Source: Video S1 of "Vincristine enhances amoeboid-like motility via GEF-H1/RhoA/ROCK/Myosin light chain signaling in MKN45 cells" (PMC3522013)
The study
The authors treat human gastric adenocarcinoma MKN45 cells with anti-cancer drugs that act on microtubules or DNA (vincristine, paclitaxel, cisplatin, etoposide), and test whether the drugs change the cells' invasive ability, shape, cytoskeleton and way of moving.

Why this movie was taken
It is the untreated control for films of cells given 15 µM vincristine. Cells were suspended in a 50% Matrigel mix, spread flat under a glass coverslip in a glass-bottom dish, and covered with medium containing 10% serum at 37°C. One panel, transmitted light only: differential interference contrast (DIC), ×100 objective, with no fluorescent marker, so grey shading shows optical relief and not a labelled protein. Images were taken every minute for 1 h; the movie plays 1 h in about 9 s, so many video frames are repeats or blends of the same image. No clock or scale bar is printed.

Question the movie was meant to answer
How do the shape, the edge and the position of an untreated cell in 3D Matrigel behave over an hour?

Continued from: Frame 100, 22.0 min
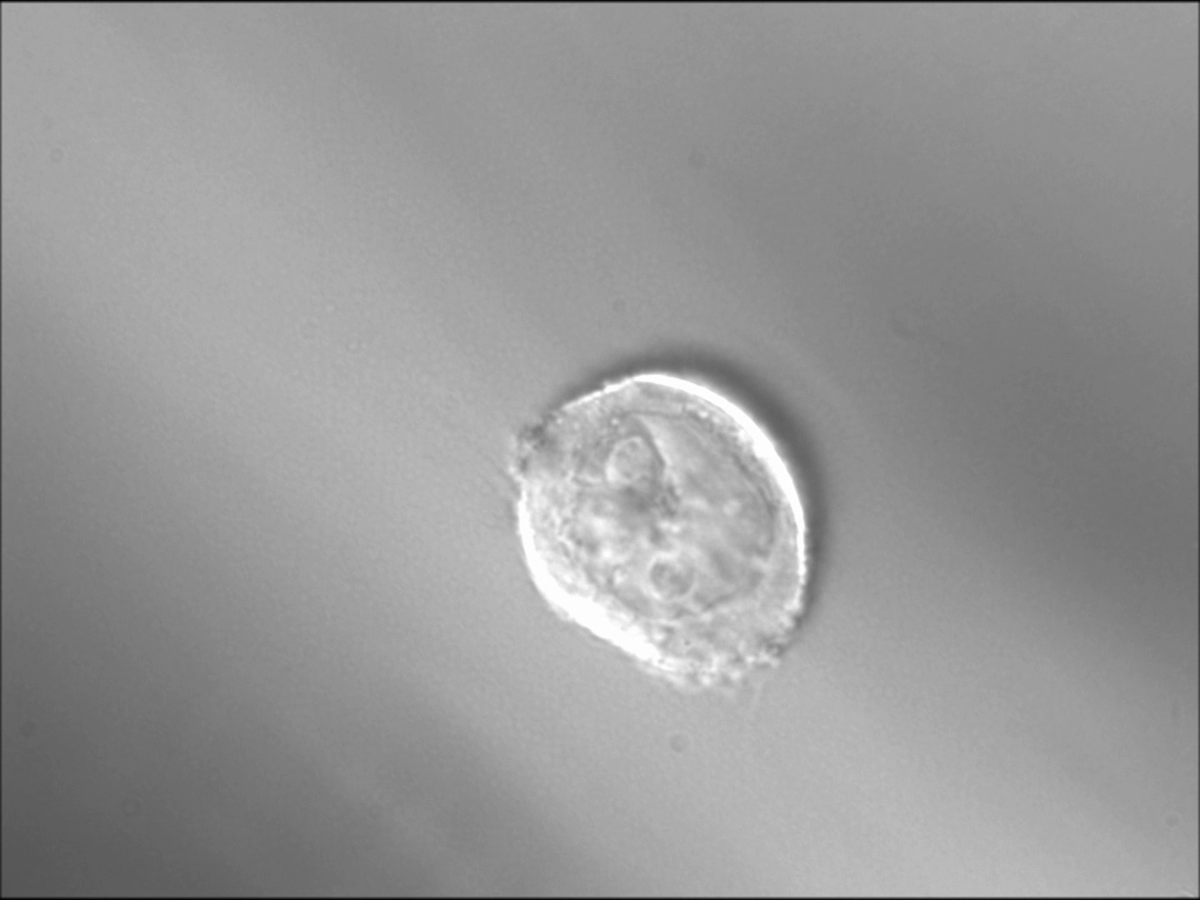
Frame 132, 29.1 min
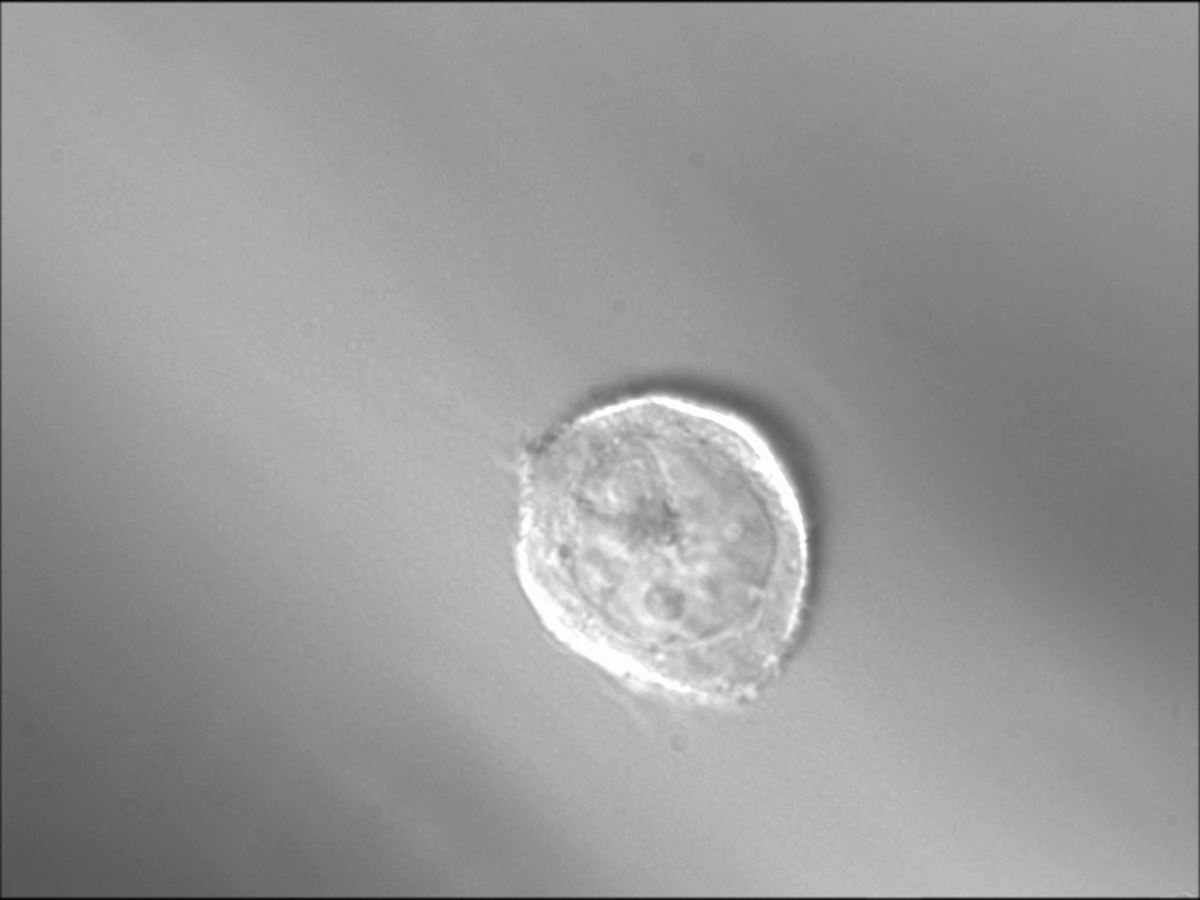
The cell pauses and then moves bodily toward the presumed front. Until about 26.7 min the rear and nucleus hold position; by 28.0 and 29.1 min both have shifted forward relative to the surrounding gel. The front gains a smaller distance, so this is mostly translocation with little further shortening, and it strengthens the case for slow, stepwise migration. Rear actomyosin contraction probably resumes once the front finds some grip, but slippage after adhesion loss would look similar.

During the pause the front extends a thin, smooth-edged veil at 24.4 min, probably an actin-rich lamellipodium or ruffle. It is lost by 25.6 min; folds return at 26.7 min, and by 29.1 min the rim is smoother, with fine strands to one side. Protrusion is therefore still short-lived, even as the margin edges forward.

Fine strands are again clear at the side patch by 28.0 min, so the final detachment suggested at 22.0 min was premature: fibres persisted out of focus or formed anew. One nucleolus also blurs as the body moves while the gel keeps its focus, so the nucleus probably tilted or shifted slightly in depth.

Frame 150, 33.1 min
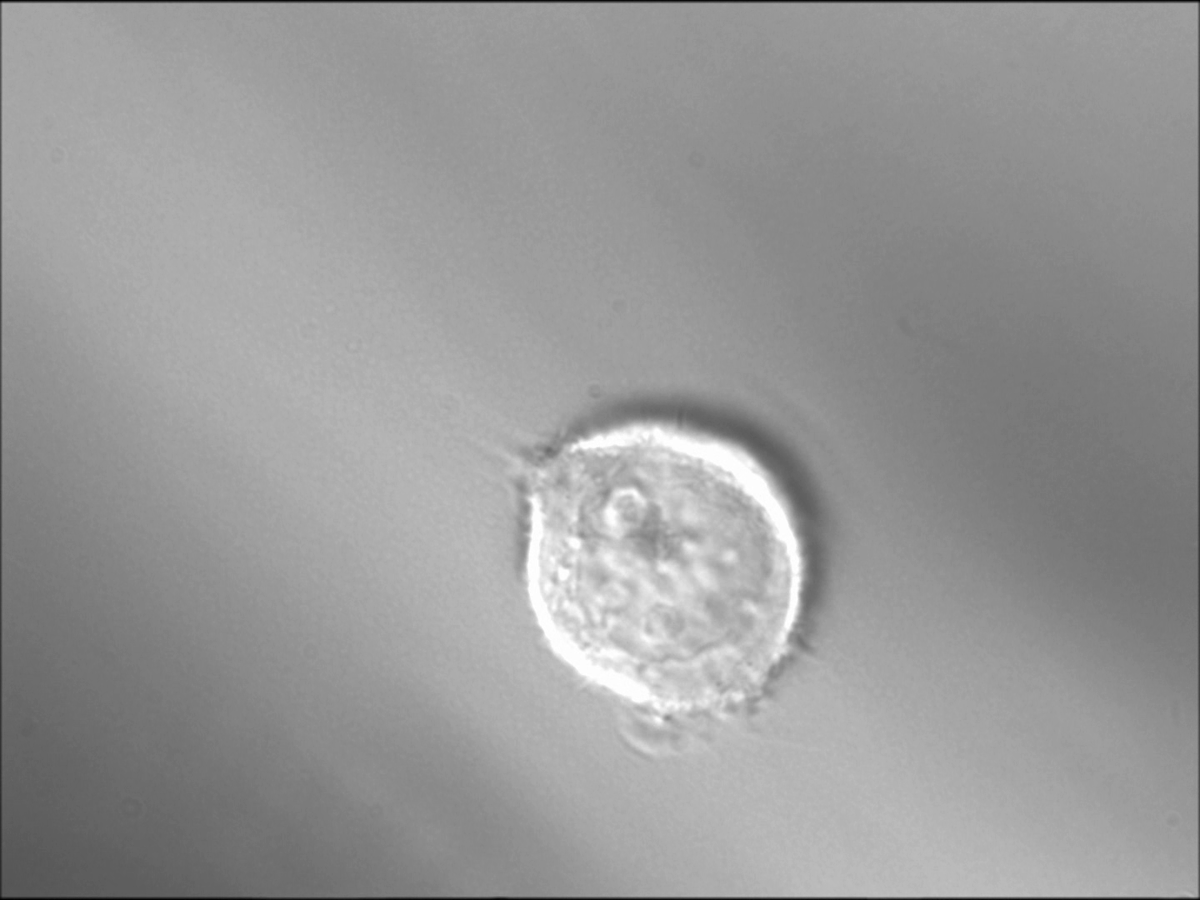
The cell resumes pulling its rear forward while the front builds a new protrusion. The rear rim draws in progressively from about 30.4 min, and the rear nucleolus follows it, while the gel texture beside the cell holds its place. Because the main front margin gains little, the body again shortens and rounds, probably under rear actomyosin contraction. The step at 33.1 min coincides with refocusing, but the earlier shift does not depend on it.

On one side of the front, folds emerge by 31.1 min, spread into a ragged fringe at 32.4 min and form a thin, rounded lobe by 33.1 min, while short spikes appear along the other side. This is probably actin-driven ruffling with filopodia; a small bleb could resemble the lobe, though the fringe before it favours ruffling.

The side corner lags behind the retreating rear, and its strands become longer and straighter, supporting tethers under renewed tension, although some could be extending actively.

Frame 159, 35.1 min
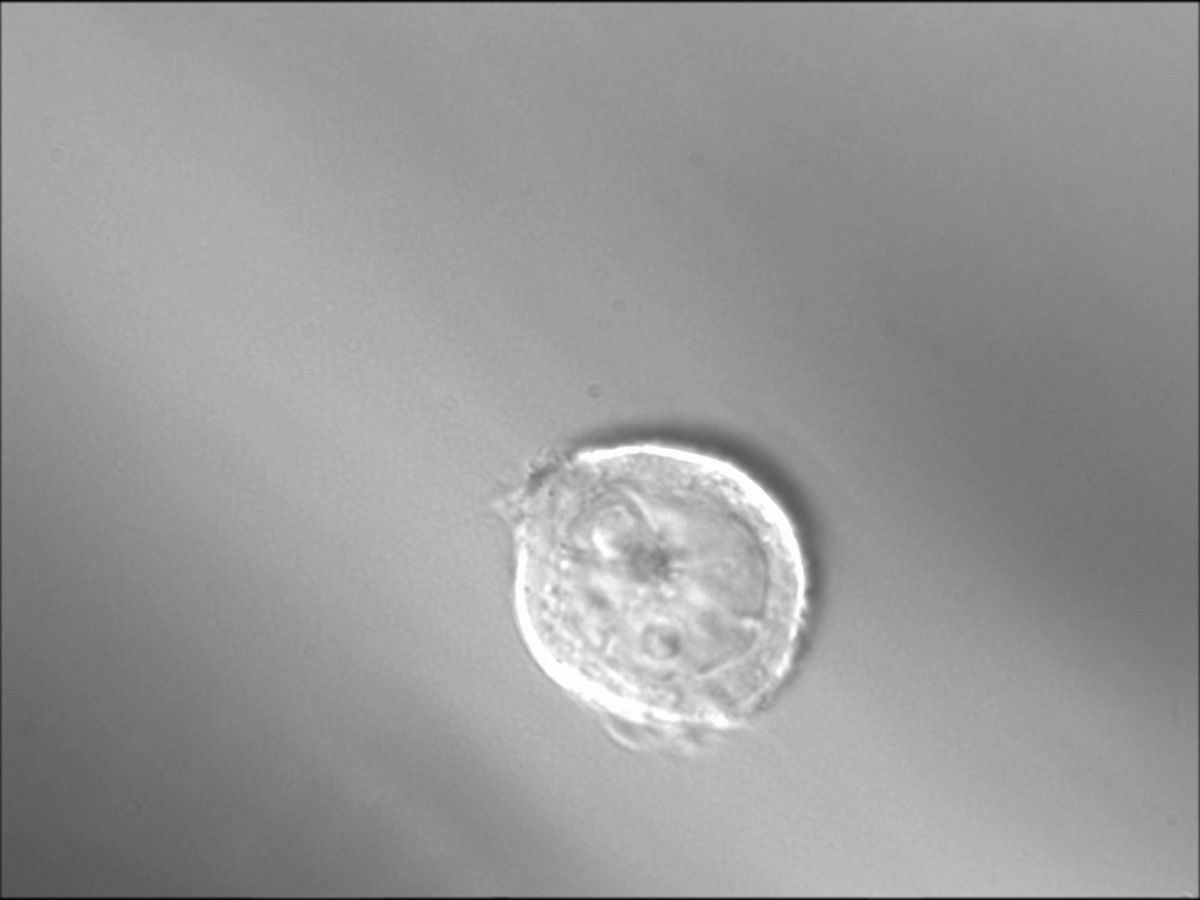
The cell keeps moving toward the presumed front, with the rear leading. In two successive image steps, the rear rim draws forward relative to the surrounding gel and both presumed nucleoli follow. The main front margin also advances, though less, so this is translocation plus further shortening. The flank bearing the side strands bulges outward, as expected if cortical contraction squeezes cytoplasm sideways, although refocusing through a wider part of the cell could exaggerate the broadening and sharpens the nuclear contours.

The front lobe does not extend. It becomes a low, folded fringe as the body margin closes in behind it, and the spikes beside it become less distinct. This favours a short-lived actin ruffle over a bleb; the body probably catches up with it as it folds back.

At the side corner, the long strands are shorter and thicker by 34.2 min and become a ragged, knobby fold by 35.1 min, while the corner itself shifts forward. Some tethers have probably let go and recoiled, though local ruffling could also build that fold.

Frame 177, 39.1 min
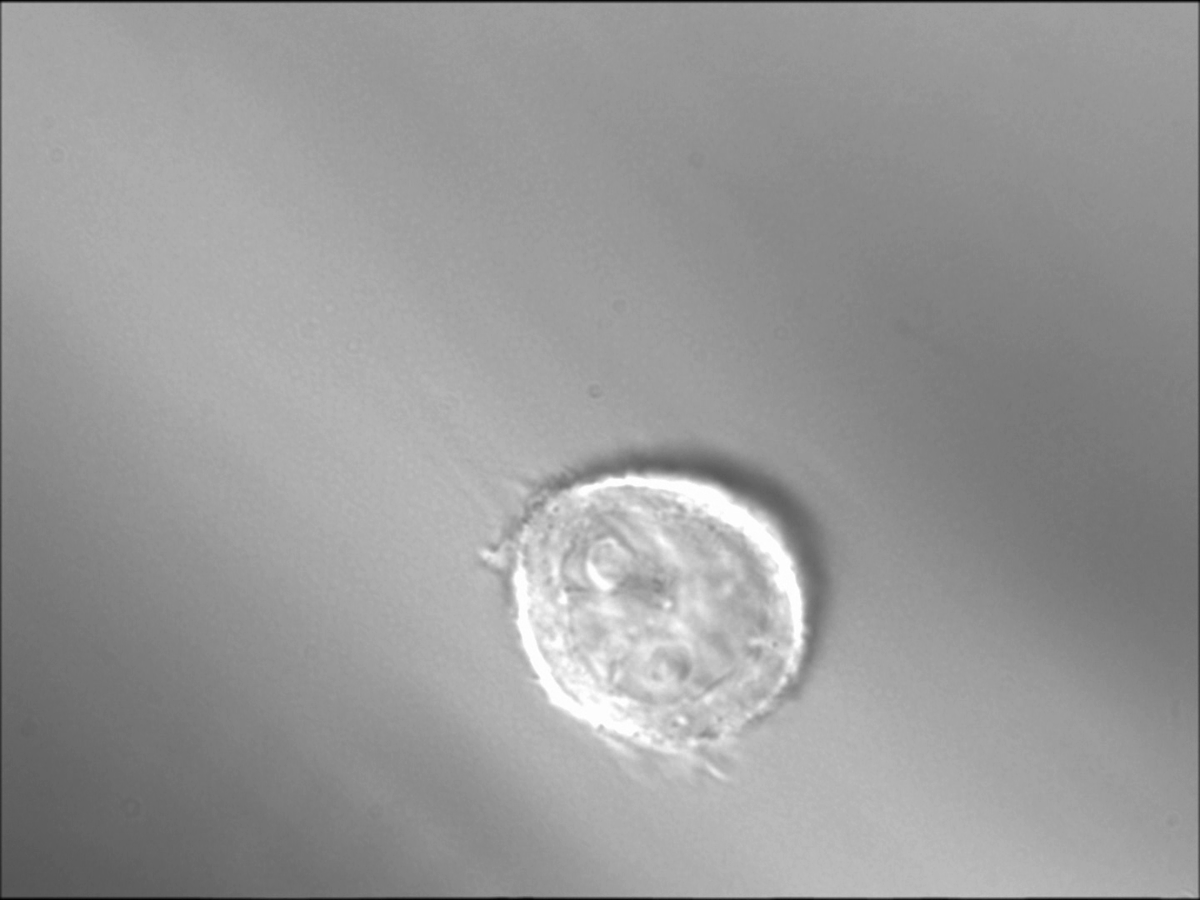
The cell is now translocating as a unit: over several successive image steps, its rear rim, both presumed nucleoli and front margin move forward by similar amounts relative to the surrounding gel. The body stays nearly the same size and round, so this is little further shortening but real displacement, the clearest coupled movement so far. Rear contraction is probably matched by front traction or pressure-driven advance, since no broad lamellipodium appears. The nucleus also turns by about 10° as it advances, its rear nucleolus swinging toward the side corner; uneven pull from the tethered flank could do this, though some tilt in depth is possible.

At the front, the low folds give way to fine bristles by 37.1 min and a few distinct spikes by 39.1 min. This is consistent with ruffles being replaced by filopodia, although folds leaving focus could contribute.

The side corner moves forward with the body. Its knobby fold gives way to straight strands at 37.1 min, then a hooked process by 38.4 min, while faint strands trail rearward into the gel at 39.1 min. Their direction supports retraction fibres still anchored behind; the hook may be slack membrane or a bending filopodium.

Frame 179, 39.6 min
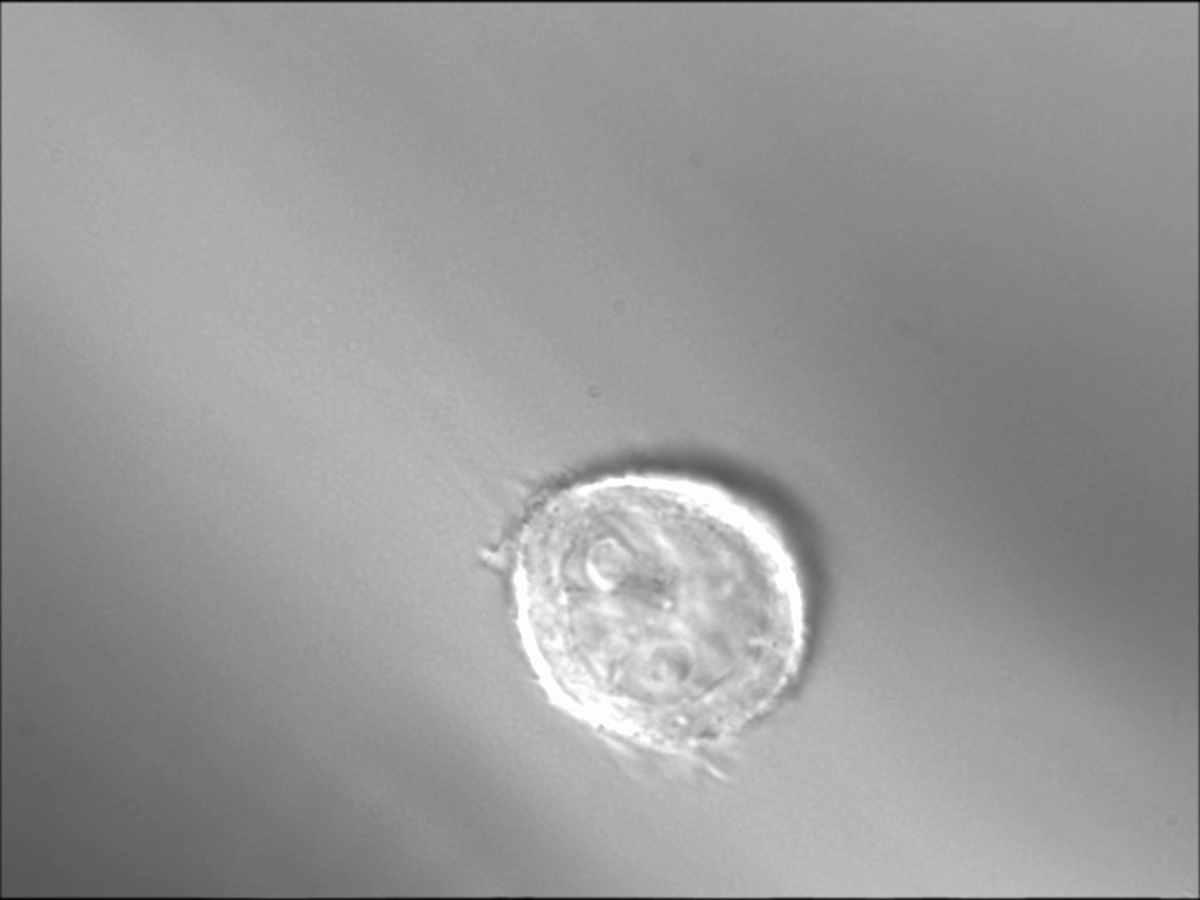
The cell shows no measurable change over this half minute: its rear rim, both presumed nucleoli, the front spikes, the hooked side process and the faint strands trailing into the gel all keep their shape and place. Even the finest projections, which have changed between most earlier images, are identical, so these frames most likely repeat one of the once-a-minute exposures. The stillness therefore does not show that translocation, cortical contraction or actin turnover has paused.

The latest real state remains the rounded, displaced cell of 39.1 min, with spikes at the front and probable retraction fibres behind the side corner. Whether the coupled advance of rear and front continues, and whether the hook is slack membrane or a bending filopodium, can only be judged from the next new image.

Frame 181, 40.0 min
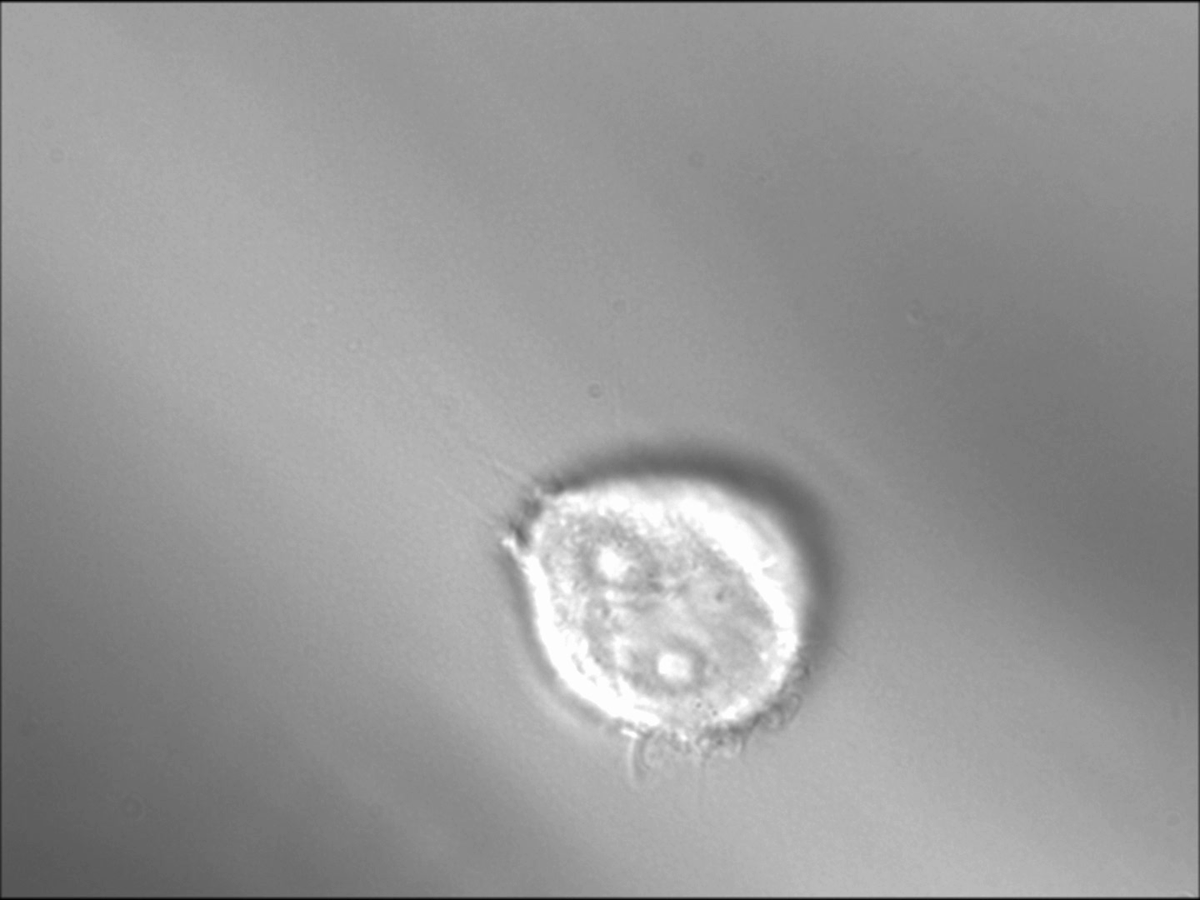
The cell has held its position while the new image shows another level of it, still tethered at the side and ruffled at the front. Both presumed nucleoli lie almost exactly where they did in the field, so the translocation seen up to 39.1 min has not measurably continued. The change came in one step with a marked focus shift, so the narrower outline and slightly withdrawn front cannot be taken as contraction.

At this level the side corner is drawn into a point with a concave flank below it, and straight strands run from it into the gel. This supports tethers still under tension, probably through remaining adhesions. The hook gives way to a short, straighter process near the corner, which may have been pulled taut or withdrawn.

At the front, curled folds and one curved process appear instead of straight spikes. The earlier suggestion that filopodia had replaced the ruffles is therefore weakened: folds may have persisted out of focus, although new actin-driven ruffling is also possible.

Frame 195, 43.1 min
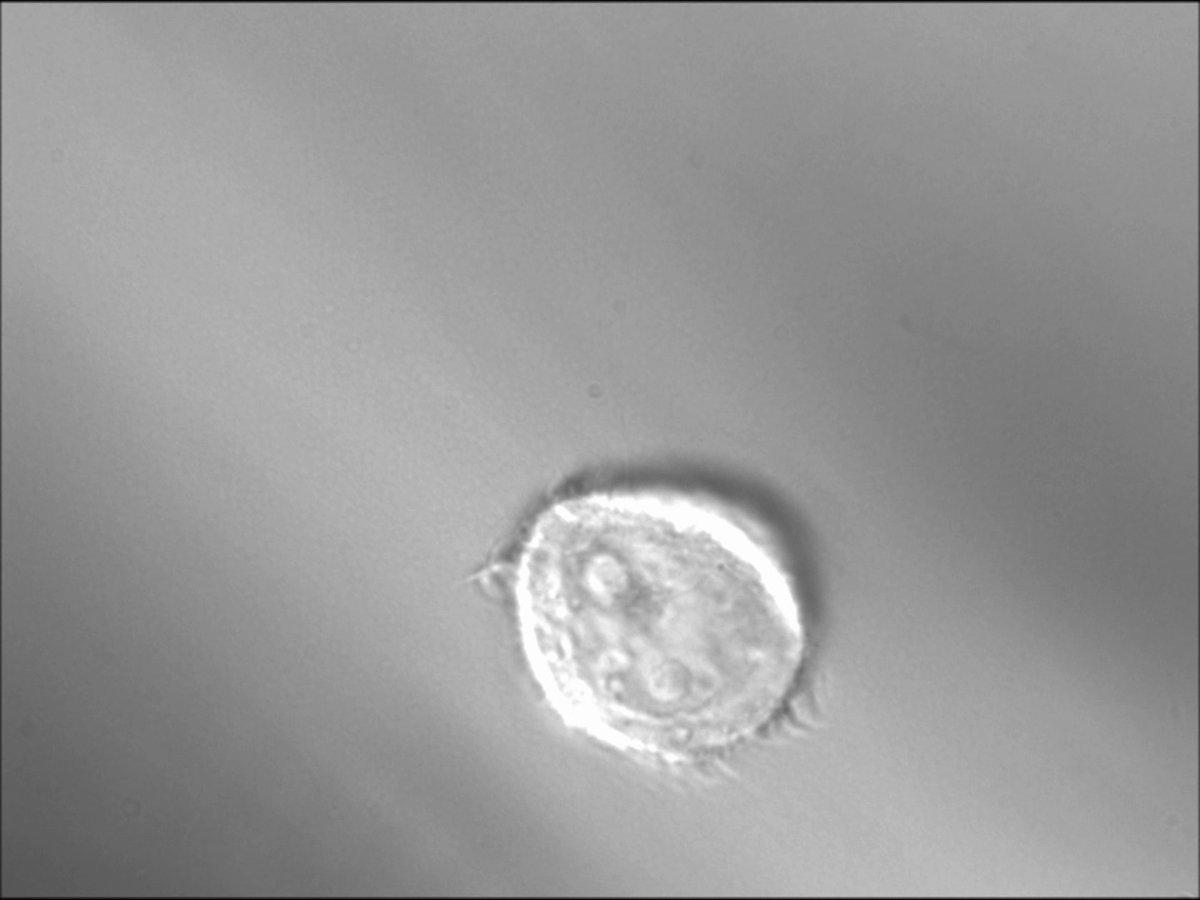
The cell creeps forward again, so the halt at 40.0 min was brief, and its nucleus also drifts toward the flank that bears the side corner. Both presumed nucleoli shift a little in successive new images while the gel texture stays in place to 42.0 min, and the rear rim follows. This is slower than the coupled advance before the halt. The last step, and the front's larger gain, coincide with refocusing at 43.1 min, so only part of the movement is certain. It is probably weak rear contraction coupled to weak front traction.

At the front, the curved process is lost from view by 41.1 min, the curled folds shrink to a small tuft by 42.0 min, and separate fine spikes line the margin by 43.1 min. Actin probably keeps remodelling from ruffles to filopodia, though some spikes may simply have come into focus.

At the rear side corner, the straight strands give way to one bent strand at 42.0 min, then only stubs, consistent with tethers releasing and recoiling. The short process beside it lengthens and hooks, then becomes a pointed fold, which favours active protrusion, although slack membrane could look similar.

